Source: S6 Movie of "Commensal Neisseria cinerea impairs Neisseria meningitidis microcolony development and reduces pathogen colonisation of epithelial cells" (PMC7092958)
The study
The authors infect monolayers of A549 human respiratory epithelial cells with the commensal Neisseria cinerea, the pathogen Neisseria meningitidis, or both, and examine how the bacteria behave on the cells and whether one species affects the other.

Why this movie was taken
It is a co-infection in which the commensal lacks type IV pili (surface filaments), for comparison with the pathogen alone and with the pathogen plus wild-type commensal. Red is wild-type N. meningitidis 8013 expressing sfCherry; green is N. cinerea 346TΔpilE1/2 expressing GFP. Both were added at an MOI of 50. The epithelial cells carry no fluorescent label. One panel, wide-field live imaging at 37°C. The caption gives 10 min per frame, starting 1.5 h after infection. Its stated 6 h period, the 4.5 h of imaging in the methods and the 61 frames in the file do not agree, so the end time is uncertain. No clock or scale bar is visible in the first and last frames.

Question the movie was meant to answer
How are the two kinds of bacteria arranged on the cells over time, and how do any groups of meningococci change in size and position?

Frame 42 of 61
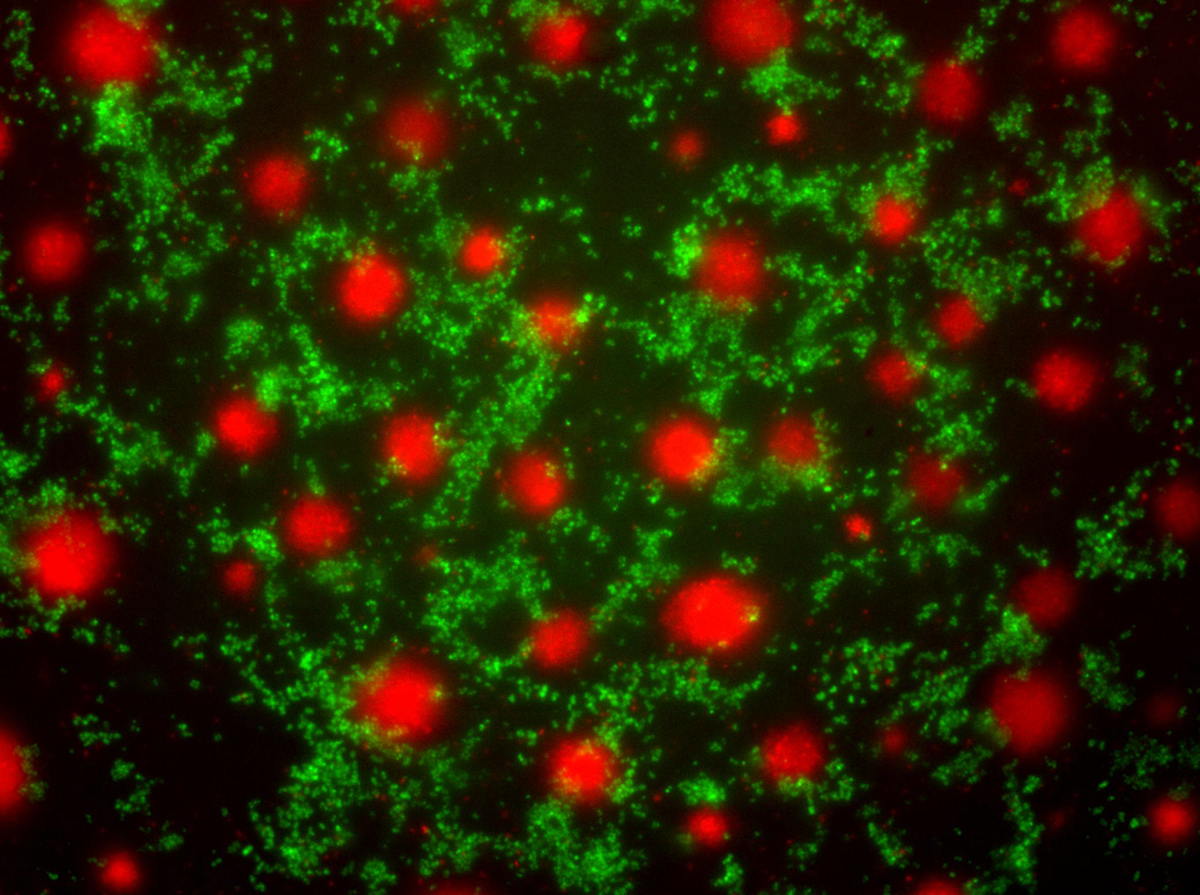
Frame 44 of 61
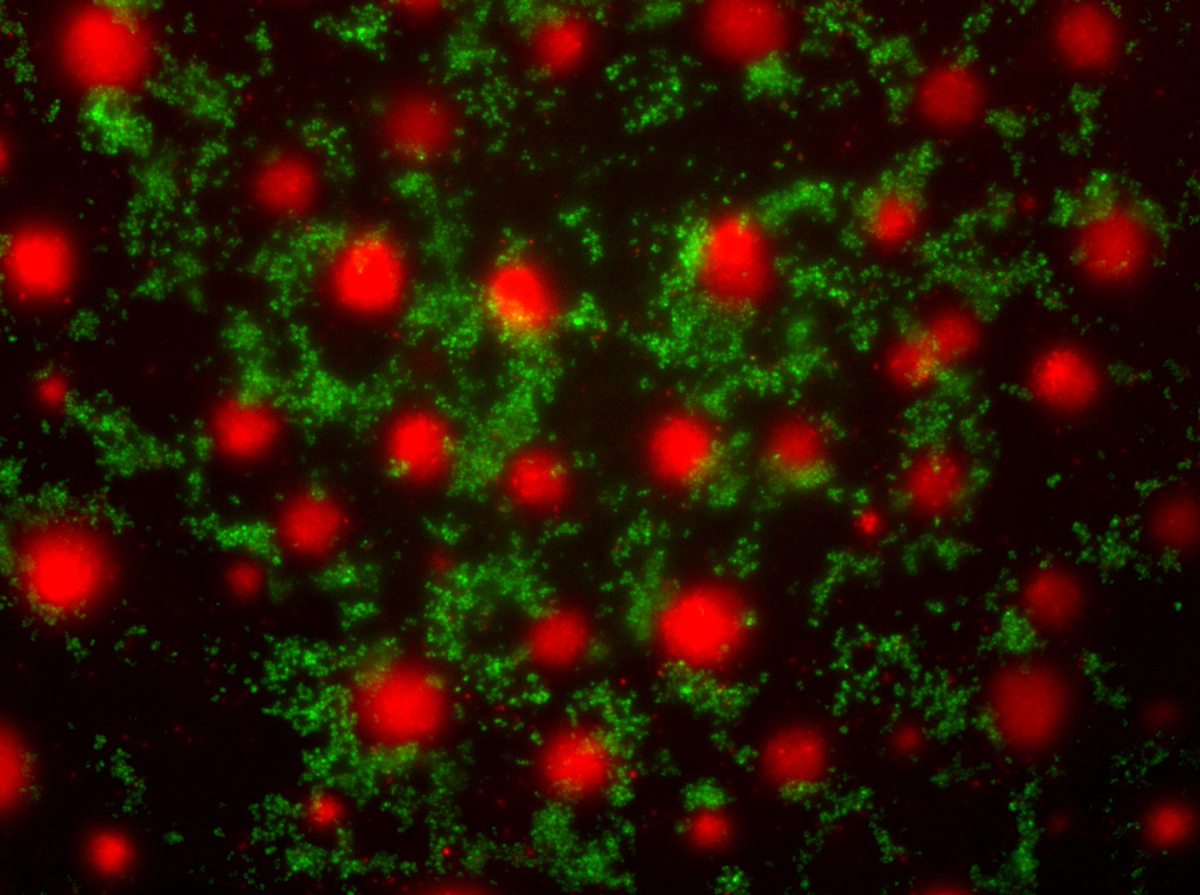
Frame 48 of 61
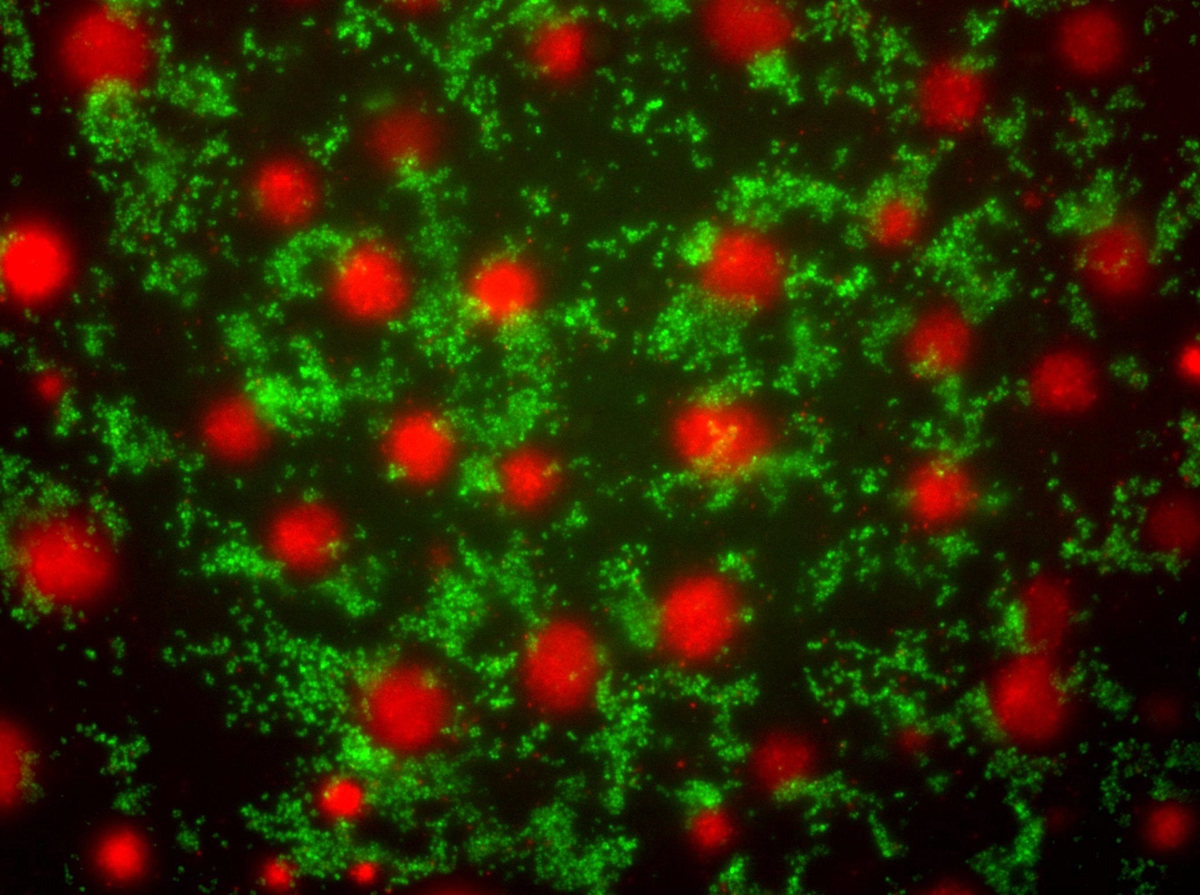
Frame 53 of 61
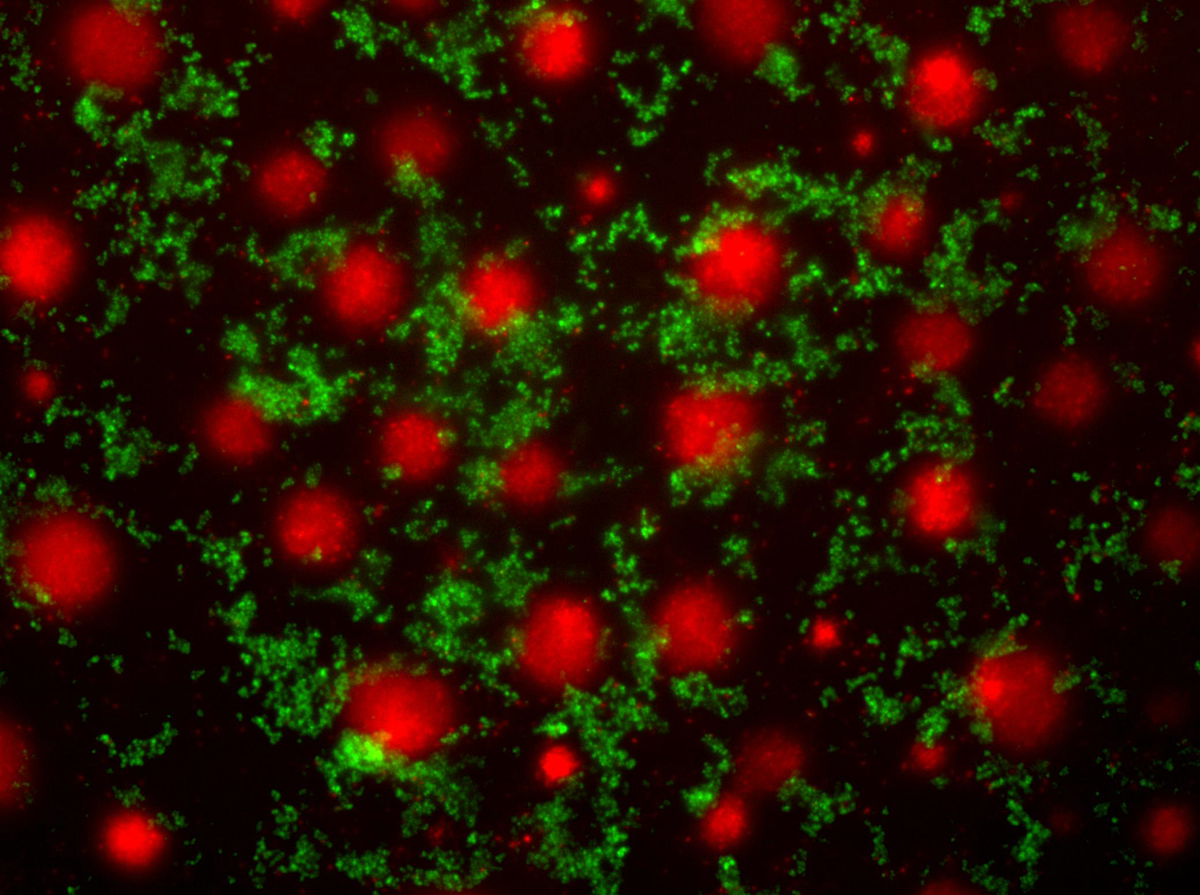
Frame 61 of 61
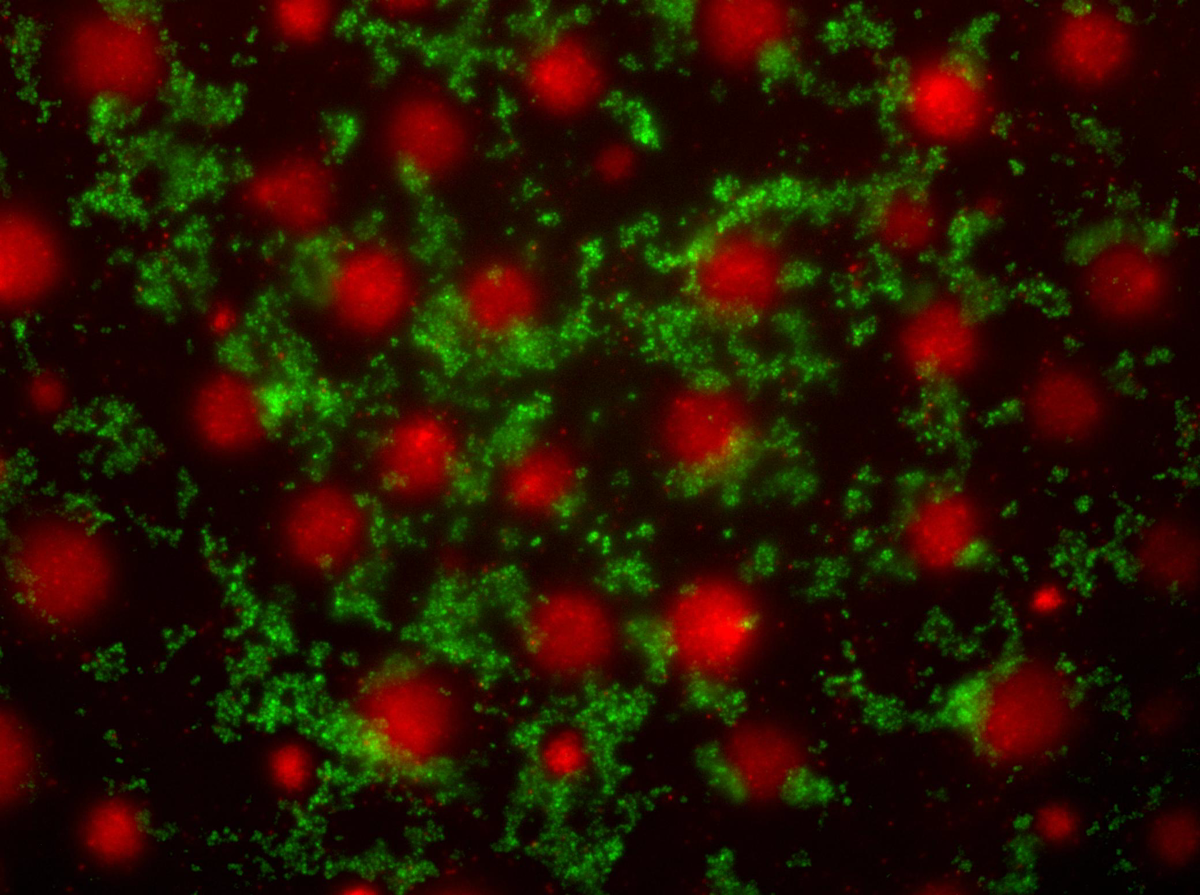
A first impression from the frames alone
GFP cocci caught in a fusing meningococcal colony seem to shift from its middle to its rim. Seen: when two colonies become one oval body (frames 46-48), a streak of GFP signal crosses its middle, near the likely contact plane. By about frames 52-61 the GFP signal lies mainly along the upper and lower-right edges, and the middle is mostly sfCherry. The large fused colony above centre (frames 18-26) earlier lost its overlapping cocci in a similar way. Inference: pilus-less cocci may be trapped at the fusion plane and then expelled, because meningococci pull on each other but not on them. Differential pilus adhesion is known to sort Neisseria in mixed aggregates. Here an interspecies sorting event may be visible within about an hour. Wide-field overlap also allows a simpler reading, in which the colony rolls or slides over cocci fixed to the host.

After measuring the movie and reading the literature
Merged pathogen colony slides off fixed commensal patch
When two meningococcal clumps merge, they briefly overlie a patch of pilus-less commensal bacteria that was already there; in the reported case the patch ends at the clump's edge mainly because the clump moves, not because the bacteria are squeezed out.

The decisive tests for trapping, z-stacks and a matched piliated or bead control, cannot be run on these wide-field movies, and the one test for excess outward motion of the cocci came out negative.

Meningococci pull on one another with type IV pili and their colonies merge like droplets. The commensal mutant has no pili and lives as a patchy lawn. Are cocci caught between merging colonies sorted out of the new body?

The sequence the first reader saw is real. In frame 46 two red colonies flank a gap; in frame 47 they are one oval with a green streak across it, and by frames 54-57 the streak lies at the lower-right rim. Green coverage of the core rises from 0.00 to 0.20 and falls to 0.01, while surrounding green stays steady.

The reading as trapping and expulsion is not supported. The streak was already in the gap in frames 44-46, though its tip shifted about 15 px at contact. From frame 48 to 57 the red body moved 19 px and the patch about 0 px along that line; its median movement, 7 px, is below the 12 px of green elsewhere. Colony motion alone gives 76-93% of the cocci's increase in distance from the colony centre, in 6 of 6 analysis settings. This is close to the refuting result the reader named, with the laboratory frame standing in for the unlabelled host.

Some results go the other way. A frozen green image predicts 0.10-0.13 late core coverage, yet 0.01 is seen, so the patch was not wholly static. All 3 persistent late fusions over green cleared their cores. In 2 of 3, colony motion dominates. In the third, near (931,348), the cocci moved outward and the colony hardly did. But 26-28% of colony-free places show outward motion that large, and 4-8% of green discs empty on their own, 21-29% if a small shift is allowed. Three chosen events cannot establish pushing. The earlier example, frames 18-26, does not clear on that time scale.

Other movies do not settle it: S5 gave one unhelpful fusion, and in S3 green overlay persists on merged commensal colonies, by eye.

The paper already states that the mutant forms no mixed colonies with meningococci and plots colony motion here. Pilus-based segregation is established in gonococci and N. cinerea. What remains is a caution: apparent sorting in wide-field merges can come from a moving colony.

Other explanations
1. Trapped in the fusion plane, then expelled by differential pilus pulling. Needs z-stacks and a piliated or bead comparison in matching fusions: neither can be run here. For: 3 of 3 late GFP-covering fusions cleared the core; frozen GFP over-predicts overlap in all 3; the patch tip moved 15 px at contact. Against: patch outside both colonies beforehand, colony shift dominates 2 of 3. About 0.06 for the index event.
2. Cocci pushed aside beneath or beside the rounding body. For: event near (931,348), f45-52, radius 11.9 to 23.7 px, GFP-only 20.6, colony-only 15.1, colony shift (4,-3) px; GFP dominates in 6 of 6 settings; fixed-core GFP falls 0.21 to 0.02 by f54, though it is back at 0.07-0.10 in f55-57. Against: the test for excess outward motion came out negative: 26-28% of off-colony places move outward as much; 4-8% of off-colony discs empty to 0.04 or less, 21-29% with a 14 px shift allowed. About 0.1 as main cause in the index event.
3. Optical hiding, bleaching or clipping. Against: steady local green and unclipped frames. Shading by a settling colony is not excluded. About 0.04.
4. Drift or splice. Against: registration steps no more than about 2.6 px, f43-61; no duplicate or jump near the event.

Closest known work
PMC7092958 (source, opened): nearest. Same movie; reports the outcome (no mixed colonies) and colony motion and merging, not the transient overlap.
PMC4625442 (opened): nearest on mechanism. Non-piliated gonococci near the front are expelled from and encircle piliated colonies; sorting in liquid is nearly complete and needs retraction. One species, no host cells, cells truly inside colonies.
PMC5610331 (opened): pilus loss sends gonococci to the colony front; agar.
PMC8263058 (opened): non-piliated N. cinerea segregates to the colony edge on solid medium; no host cells.
PMC8132470, PMC4565587 (search abstracts only).
Left as new: only a description of transient overlap and its loss in 3 fusions of one movie, with no new mechanism shown.

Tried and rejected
Long-range matching to one f48 template decorrelated after about f53; replaced by frame-to-frame tracking. First background null had 20 points; replaced by 107. The thought that event (931,348) proved active displacement was dropped after the colony-free null. Fusion finding gave 3 or 9 candidates by threshold, several being the same event; most had core coverage 0.05 or less. One near (1035,770) had 0.22 for a single frame and was set aside, so n=3 is post hoc. S3's phase merge prevented a matching measurement. The early event was not decomposed by tracking.

